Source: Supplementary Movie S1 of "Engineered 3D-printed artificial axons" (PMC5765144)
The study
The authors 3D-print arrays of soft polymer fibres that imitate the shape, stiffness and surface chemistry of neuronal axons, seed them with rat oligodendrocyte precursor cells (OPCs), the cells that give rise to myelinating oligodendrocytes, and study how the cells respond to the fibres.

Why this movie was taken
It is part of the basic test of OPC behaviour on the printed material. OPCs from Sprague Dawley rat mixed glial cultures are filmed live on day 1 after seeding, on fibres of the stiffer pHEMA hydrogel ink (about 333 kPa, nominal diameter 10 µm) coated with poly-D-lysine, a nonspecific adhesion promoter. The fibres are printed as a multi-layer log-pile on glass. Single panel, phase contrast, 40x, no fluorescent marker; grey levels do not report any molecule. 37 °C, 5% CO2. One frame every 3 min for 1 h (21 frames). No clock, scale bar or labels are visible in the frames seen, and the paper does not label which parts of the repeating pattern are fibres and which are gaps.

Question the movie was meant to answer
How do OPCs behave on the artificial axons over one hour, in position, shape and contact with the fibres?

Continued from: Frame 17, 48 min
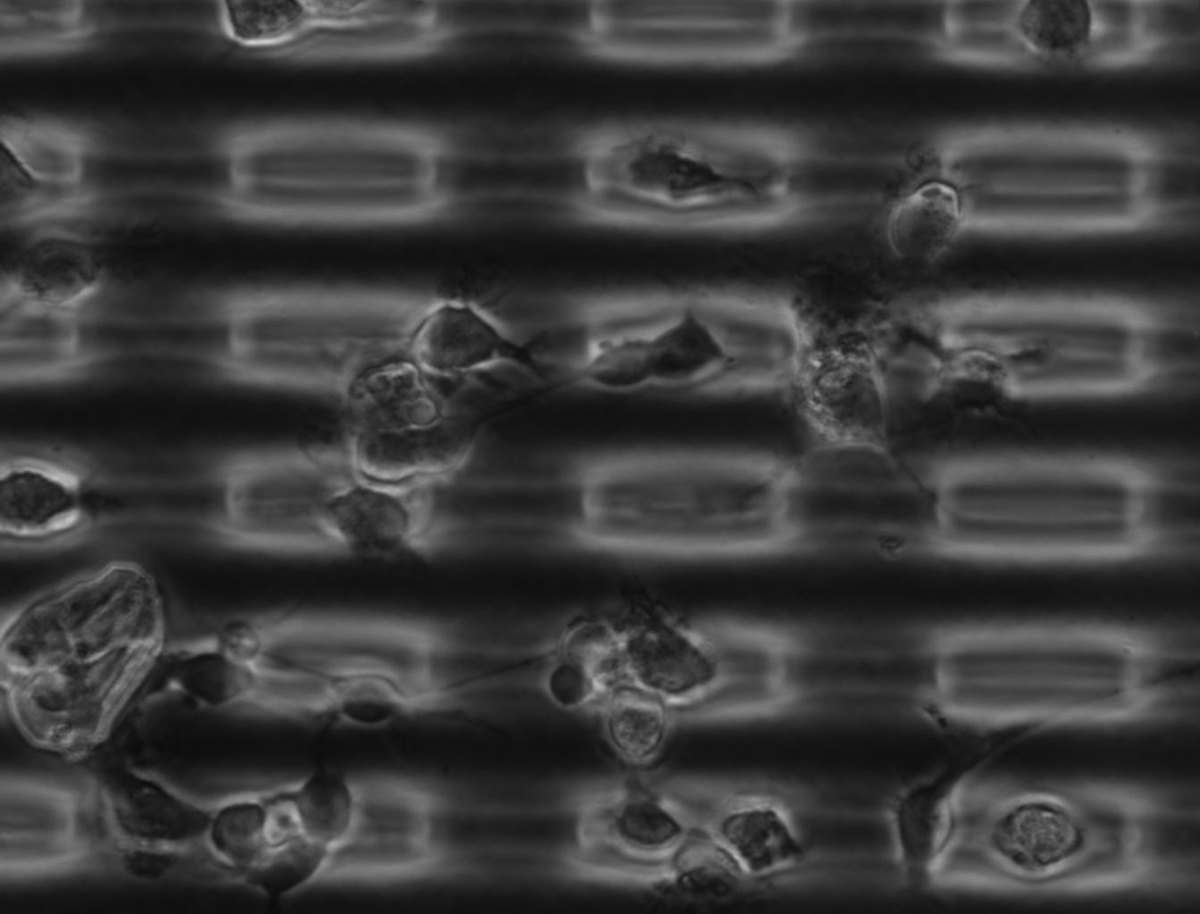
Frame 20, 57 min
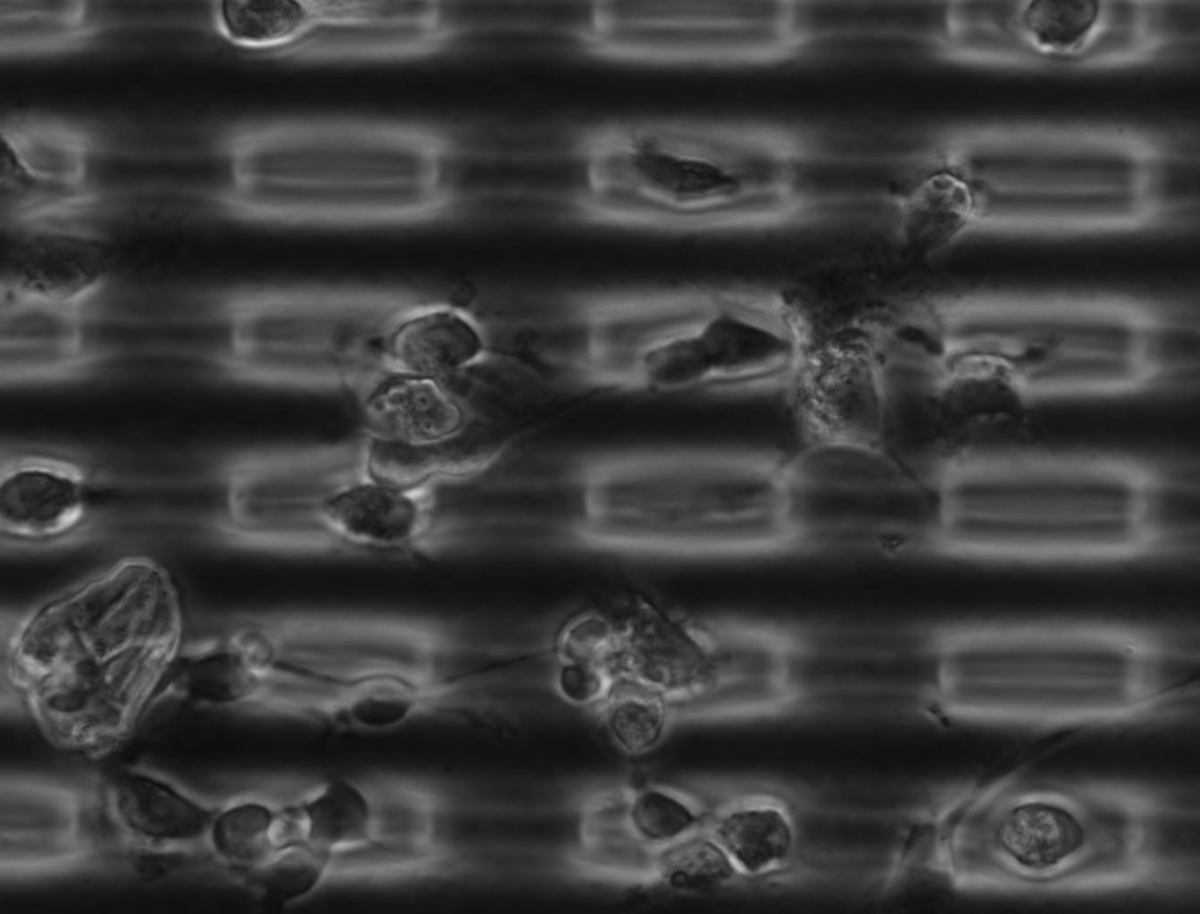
The OPCs continue to gain ground along the lattice while releasing side anchors. The linked pair resumes its advance and by 57 min its leading tip reaches the bridging cell's edge. The tether to the clump remains, though its attachment to the pair's rear is now unclear. Whether the contact is adhesive cannot be told.

The forked cell's soma moves away from the neighbouring row, mostly after 51 min, while its long process there stays put and the trunk thins. The process now behaves as a trailing tether, so a long-held anchor did not commit the cell to that row.

Retraction is abrupt elsewhere. A cell in the chain below the ridged mass loses its process toward the small lens-shaped cell in the next row between 51 and 54 min, and the clump's uppermost cell rounds up by 57 min, apparently leaving a remnant. Both fit adhesion failure followed by cortical contraction. Meanwhile the angular member of an existing trio rounds up but stays against its two neighbours, and the ridged mass shifts as one cohesive unit toward its attached neighbour.

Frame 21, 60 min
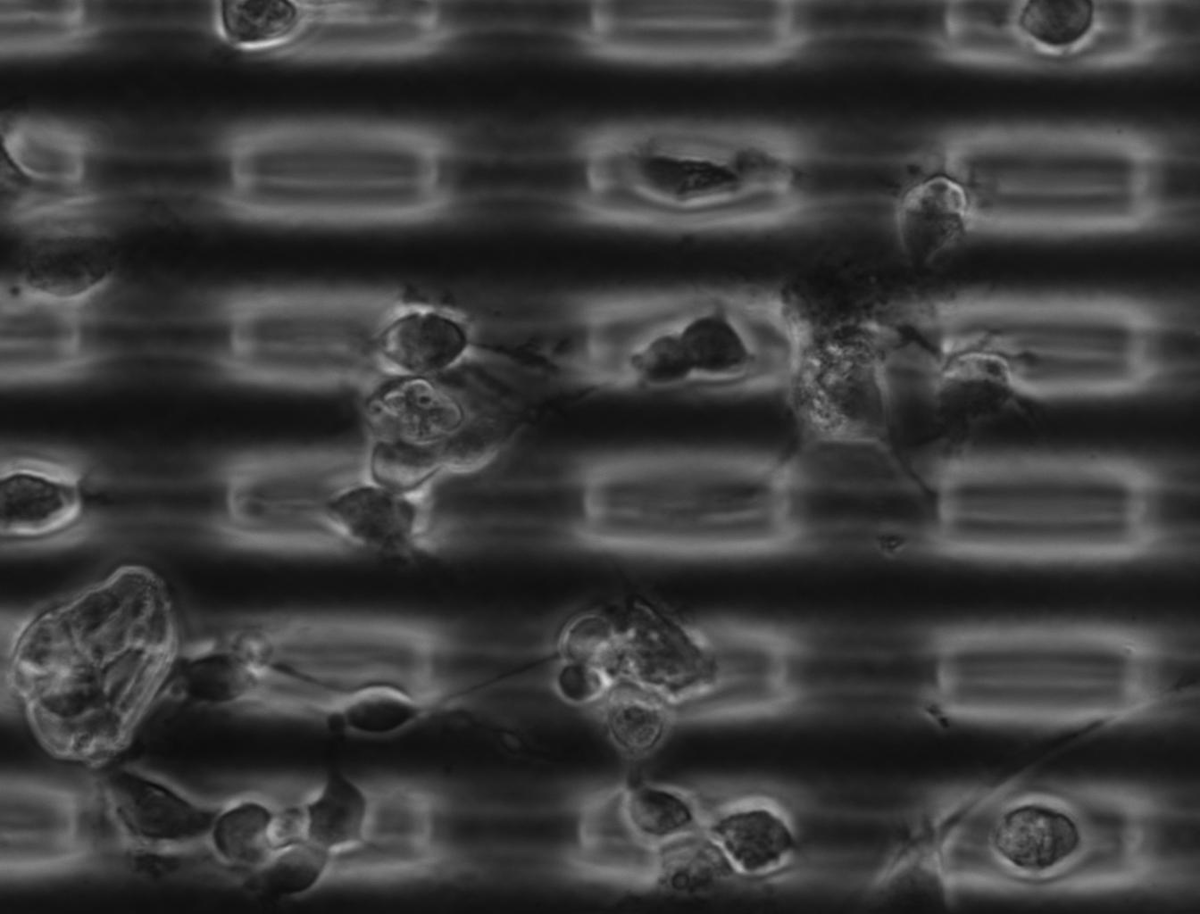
The OPCs end the hour still testing and releasing contacts, and the linked pair gives the clearest reversal. Its leading cell loses contact with the bridging cell within 3 min, pulling its pointed front back into a rounded body, while the rear partner gains a small bulge. The touch was probably weakly adhesive, and the retraction fits a failed front anchor followed by cortical contraction. The clump's long tether ends short of the pair, so it probably belongs to a clump cell.

Elsewhere cells respread: the cell that once crossed and returned, now against the clump, turns from rounded to angular. The cell in the chain below the ridged mass again sends a process to the small lens-shaped cell in the next row, restoring a contact it lost after 51 min. The bridging cell shows strands at both lower corners, so the earlier fading was probably defocus.

Over the hour, fibres probably guided polarity and some migration, but OPCs crossed rows and changed shape reversibly. None visibly wrapped a fibre, as expected this early, though phase contrast could miss thin membrane.

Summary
OPCs move by extending processes, anchoring them, pulling the soma and letting older attachments go. Here they did so on fibres offering only shape, stiffness and charge-based adhesion. In the first 9 min, two cells in one row advanced along the lattice. The leader, the lens-shaped cell, then turned out of its row on a thin tether, touched a small neighbour at 18 min and was back in its row by 27 min, close to where it began. An angular cell crossed to the next row by 18 min and stayed. Throughout, cells switched between spindle, angular and rounded forms. A linked pair moved along its row, reached the bridging cell by 57 min and withdrew by 60 min. A forked cell, joined to a fine process in the next row by 18 min, thickened its trunk there by 48 min, but its soma then retreated while the process held. The bridging cell stayed anchored throughout. Abrupt retractions, some within one 3-min interval, fit adhesion failure followed by actomyosin contraction, though neither was measured. In cultured Schwann cells, another myelinating glia, motile shapes also interconvert within half an hour and myosin II helps move the soma (PMC3522601). No division, and no clear death, was established.

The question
The movie answers partly. OPCs remain attached overall but dynamic: many shift by less than one lattice repeat, change shape reversibly and exchange neighbours. Processes often outlast soma movements. Spindles and along-row processes suggest guidance (0, 33 and 60 min), but crossings show it is not confinement (18 and 27 min). The bridging cell at 0–60 min shows stable multi-point attachment. Contact with the fibres is the weakest part, because phase contrast cannot resolve depth and focus changes between 30 and 33 min. Movie S4, on the same ink, offers a clue: its uninterrupted bands keep a nearly constant width while the compartment rows vary, and MBP-GFP membrane runs along one such band. By analogy, the continuous bands here are probably upper fibres and the compartment rows gaps over deeper cross-fibres. Moving along a row would then mean moving beside fibres, and crossing rows would mean passing over or under one. No wrapping is visible, but thin membrane could be missed. Without flat or uncoated controls, geometry, stiffness and coating cannot be separated.

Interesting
1. The forked cell's long process predates its trunk. A fine line crosses the neighbouring compartment at 0 min, lies at a flatter angle by 12 min and is joined to the cell by 18 min. Because it moves, it is probably a living process rather than fixed residue; whether the forked cell owned it from the start is uncertain. Confidence is moderate. Sparse membrane labelling with z-stacks would trace ownership.

2. Long tethers persist while somas reverse, as in the lens-shaped cell (9–30 min), which returns almost to its starting place, and the forked cell (48–60 min). Tethers may act as positional anchors, letting cells sample fibres without losing attachment. I am fairly sure of the persistence, less of its function. Laser-cutting tethers, or blebbistatin with labelled adhesions, would test it.

3. The ridged mass becomes compact and shifts as a unit (18–60 min), with internal boundaries from 33 min. It is probably several cohering cells, but might be another glial type from the mixed culture. Confidence is moderate for several cells, low for identity. Nuclear staining with Olig2, GFAP and Iba1 would decide.

